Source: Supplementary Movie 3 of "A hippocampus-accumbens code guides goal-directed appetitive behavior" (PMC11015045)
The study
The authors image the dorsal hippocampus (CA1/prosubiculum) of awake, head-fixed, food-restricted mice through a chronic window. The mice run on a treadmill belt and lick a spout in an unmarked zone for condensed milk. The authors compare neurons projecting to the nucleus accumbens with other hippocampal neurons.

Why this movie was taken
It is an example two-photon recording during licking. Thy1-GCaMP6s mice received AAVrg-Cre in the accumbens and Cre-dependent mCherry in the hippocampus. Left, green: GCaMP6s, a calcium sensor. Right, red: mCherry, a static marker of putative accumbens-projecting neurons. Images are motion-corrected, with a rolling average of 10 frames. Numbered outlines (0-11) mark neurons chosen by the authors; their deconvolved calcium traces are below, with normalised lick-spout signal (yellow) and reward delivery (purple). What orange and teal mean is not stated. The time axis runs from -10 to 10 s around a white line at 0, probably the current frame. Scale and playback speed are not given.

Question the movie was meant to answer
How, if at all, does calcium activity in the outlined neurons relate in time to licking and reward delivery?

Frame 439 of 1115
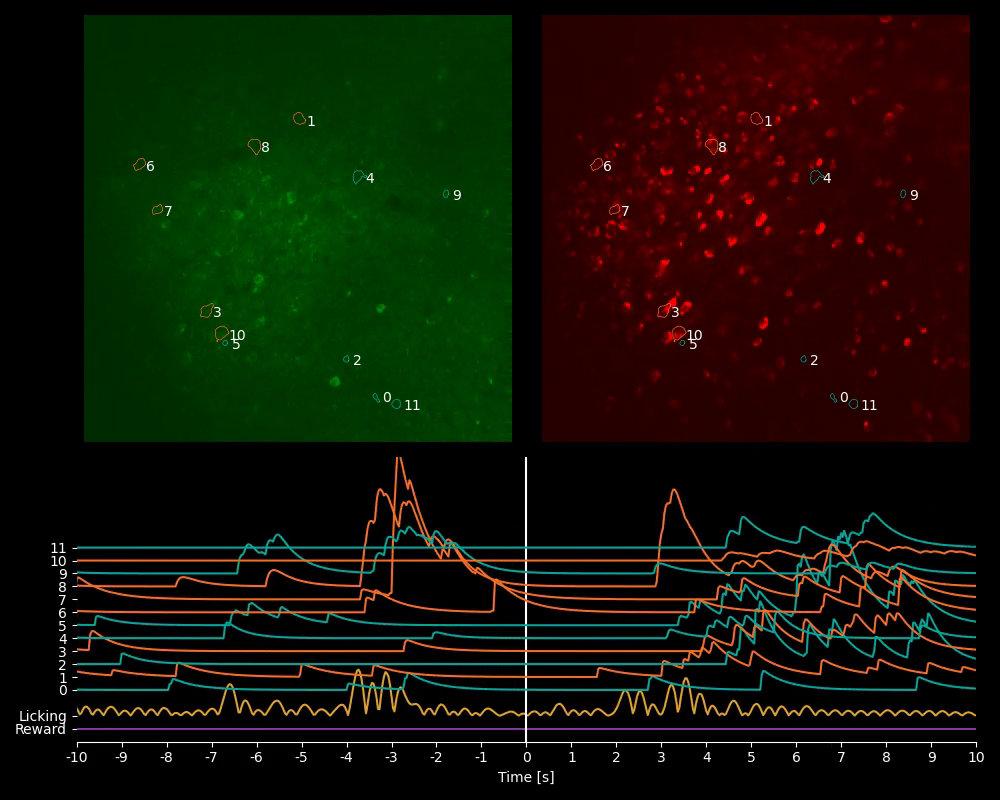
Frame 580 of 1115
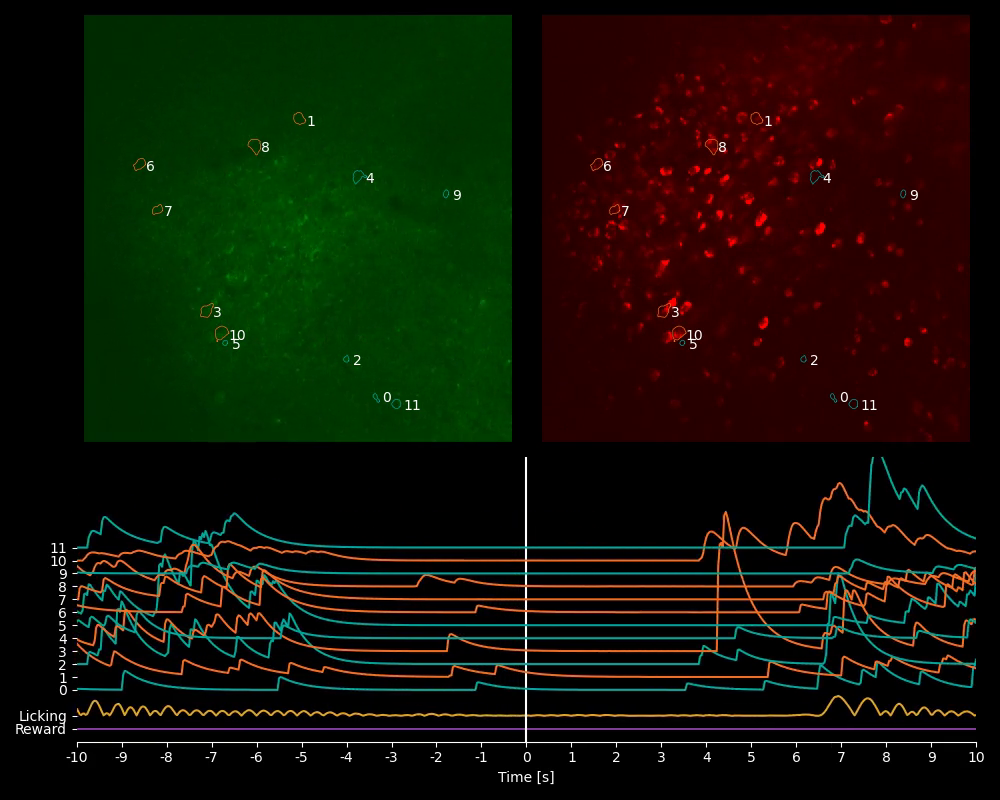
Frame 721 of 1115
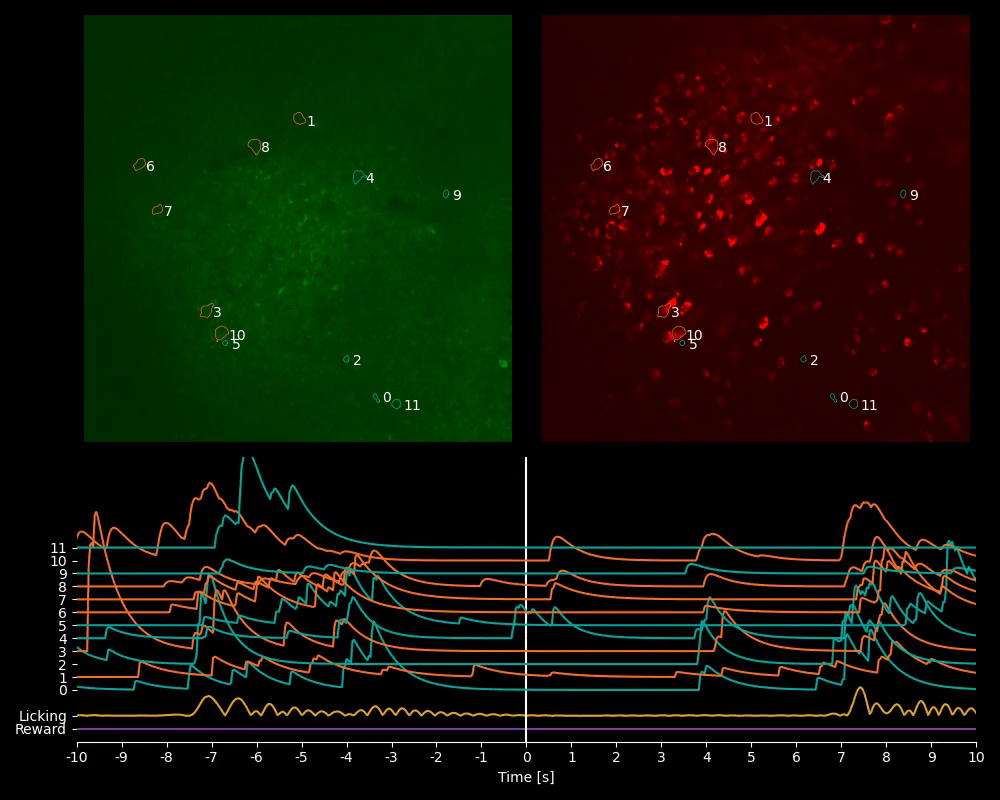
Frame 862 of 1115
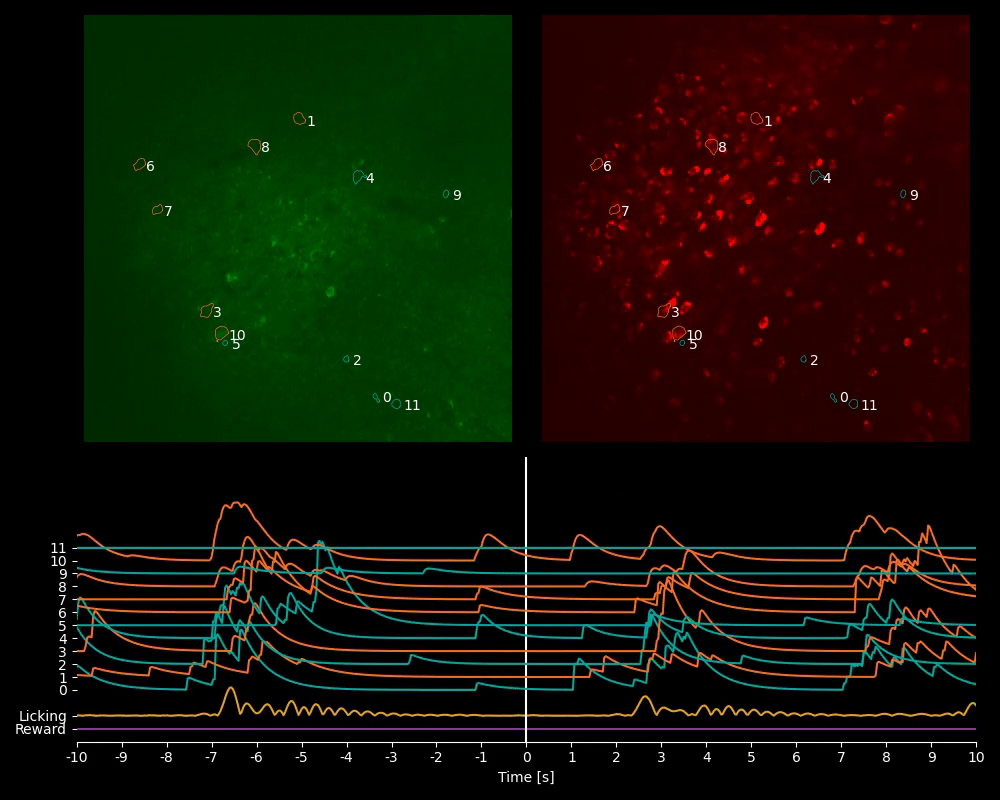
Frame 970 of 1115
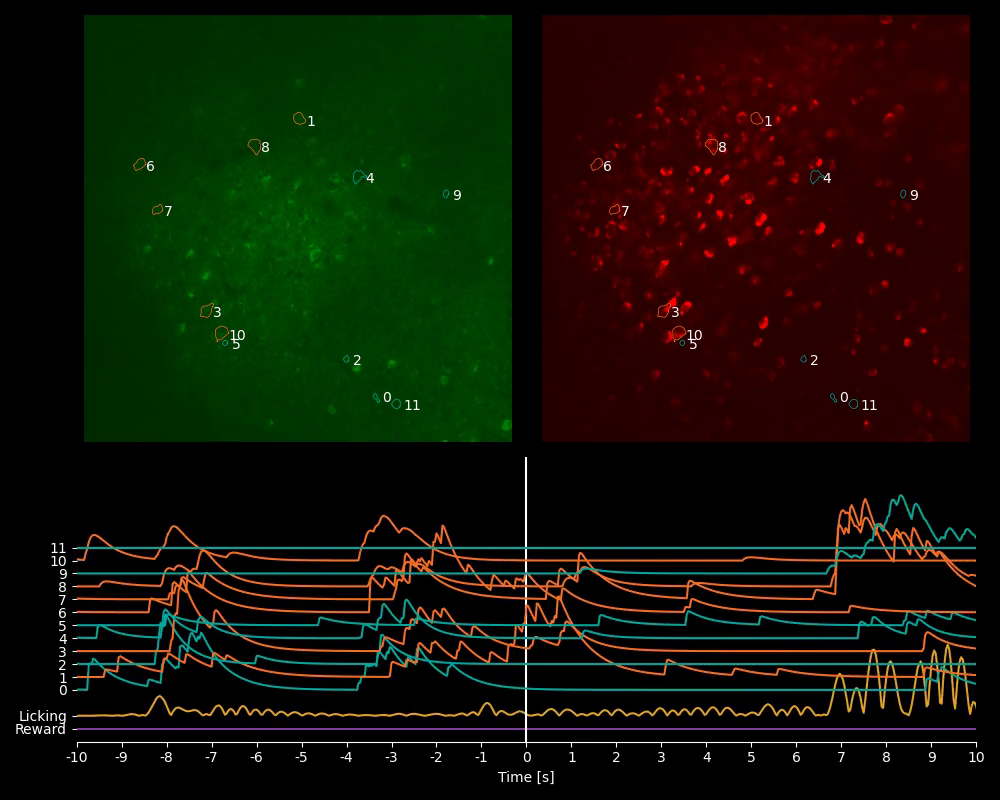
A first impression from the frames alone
The reward arrives at a sequence phase where the mouse was barely licking on the earlier, unrewarded pass. In both passes a lick bout accompanies the 7-8-9 surge. In the first pass strong licking stops by about 41.5 s, and the phase after neuron 6's jump (about 43-44 s) has only low spout signal and no milk. In the second pass licking continues through that phase and milk comes about 1.5 s after the jump. If the sequence reports belt position, the first pass may have been a missed reward zone and the next strong licks (about 46-47 s) came too late. The neural sequence would then continue whether or not the mouse licks at the right place. This is inference, because the zone and position are hidden and the reward rule is not stated.

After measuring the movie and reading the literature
Mouse missed its reward zone one lap
On one lap the mouse licked shortly before the hidden reward spot, ran through it almost without licking and got no milk, and on the next lap it kept licking, stopped there and was rewarded; the paper's own position plot of the same recording shows both laps.

The key neural claim, that the activity sequence runs on whether or not the mouse licks, cannot be tested here: there is one unrewarded and one rewarded pass, and licking accompanied the surge on both. What can be checked is the behaviour, and there the first reader's guess of a missed reward zone holds up.

I rebuilt the scrolling traces into one timeline. Neurons 7, 8 and 9 surge together at about 40 and 104 s, and 3 of 3 do so in the raw calcium images on 2 of 2 passes. On the first pass licking then dies away and is near its floor from 43.1 to 44.5 s; on the second it goes on until milk comes at 109.07 s.

The movie hides position, but Fig. 6a shows it for this recording. Its 10 marked lick onsets fit the movie with rms 0.06 s, and the reward, left out of the fit, lands within 0.05 s. On lap 2 the mouse had stopped at about 342 cm of the 360 cm belt when milk came. On lap 1 it crossed 330-360 cm between about 43.0 and 44.5 s, with hardly any lick signal, and its next strong licks fell near 27 cm of the following lap. The figure marks a lick onset there, which by the authors' rule needs three seconds without detected licks. As milk must be earned by licking in the zone, no milk is what the task prescribes. One measurement sits badly with a zone starting at exactly 330 cm: on lap 2 milk came about a second after that point despite licking. Exact bounds and trigger threshold are therefore unknown, but no lick was detected on lap 1 under either placing.

The neural part is weaker. The surge falls at about 295 and 286 cm, as place coding would predict, but also with a lick bout each time. Neuron 8 matches the paper's lick-excited cell 118 and surges again with licks near 27 cm. Yet few of the 10 marked lick onsets carry a large raw surge (1 for neuron 7, 2 for neuron 8; by eye), so licking alone is not enough. Neuron 6, the phase landmark, shows raw support for its jump on 0 of 2 passes, although the same measure finds its bursts.

The other movies viewed carry no lick, position or reward trace. Missed laps are ordinary in this task (Fig. 1b; Supplementary Fig. 1j), and position coding on unrewarded laps has been studied at scale (PMC9636178). This is a correct reading of an event already plotted in the paper.

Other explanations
1. The mouse was outside the zone at 43-44 s (0.04): against, the Fig. 6a position and lap reset. For, zone bounds are inferred and the lap 2 reward came at 342 cm, not at 330 cm; digitising error is a few cm.
2. Reward does not depend on licking (0.01): against, text and Methods.
3. The mouse licked in the zone but the piezo or pump missed it (0.03): ripple of 0.15-0.3 exceeds the quiet level but is far below the bouts and not counted by the authors' detector. No face video for this session is available.
4. The 7-8-9 surge follows licking or slowing rather than position (neuron 8 about 0.5; 7 and 9 open). For: a lick bout on 2 of 2 surges; neuron 8 is very probably the paper's lick-excited cell 118 (same place and peak times) and surges again at 47 s near 27 cm. Against: by eye in a check, of the 10 marked lick onsets only 1 (104 s) carries a large raw surge of neuron 7 and 2 (46 and 104 s) of neuron 8. Two laps cannot separate licking, slowing and place.
5. The neuron 6 landmark is a deconvolution or contamination event (about 0.5): no raw change on 2 of 2 passes, though the 10-frame average could hide a weak transient.

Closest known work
PMC11015045 (source, opened): nearest; same recording, same two laps, position and reward plotted. Left as new: only the remark that lap 1 was a miss.
PMC9636178 (passages opened): CA1 position decoding on unrewarded laps grouped by whether mice still lick; spatial coding worsens when reward expectation, read from licking, is lost. There reward is withdrawn; here the mouse misses it.
PMC6435828 (passages opened): rat place cells at unmarked goal zones, rewarded or unrewarded; title reports insensitivity to goal value. Differs in species, task and method.
PMC12229891 (passages opened): space- versus goal-referenced CA1 place cells on a treadmill; separates them by moving the reward, not by missed laps.

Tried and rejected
First lick extraction picked up other traces and was replaced by a hue-limited, connected trace, which still clips tall peaks on pass 2. Times first read from the last stitched panel of a check were stretched by a display error and were corrected from a check and checks. Square-box regions were replaced by pixels inside the outlines for neurons 6, 7 and 8; neuron 6 stayed flat at both jumps in both. Four literature searches gave no closer match.

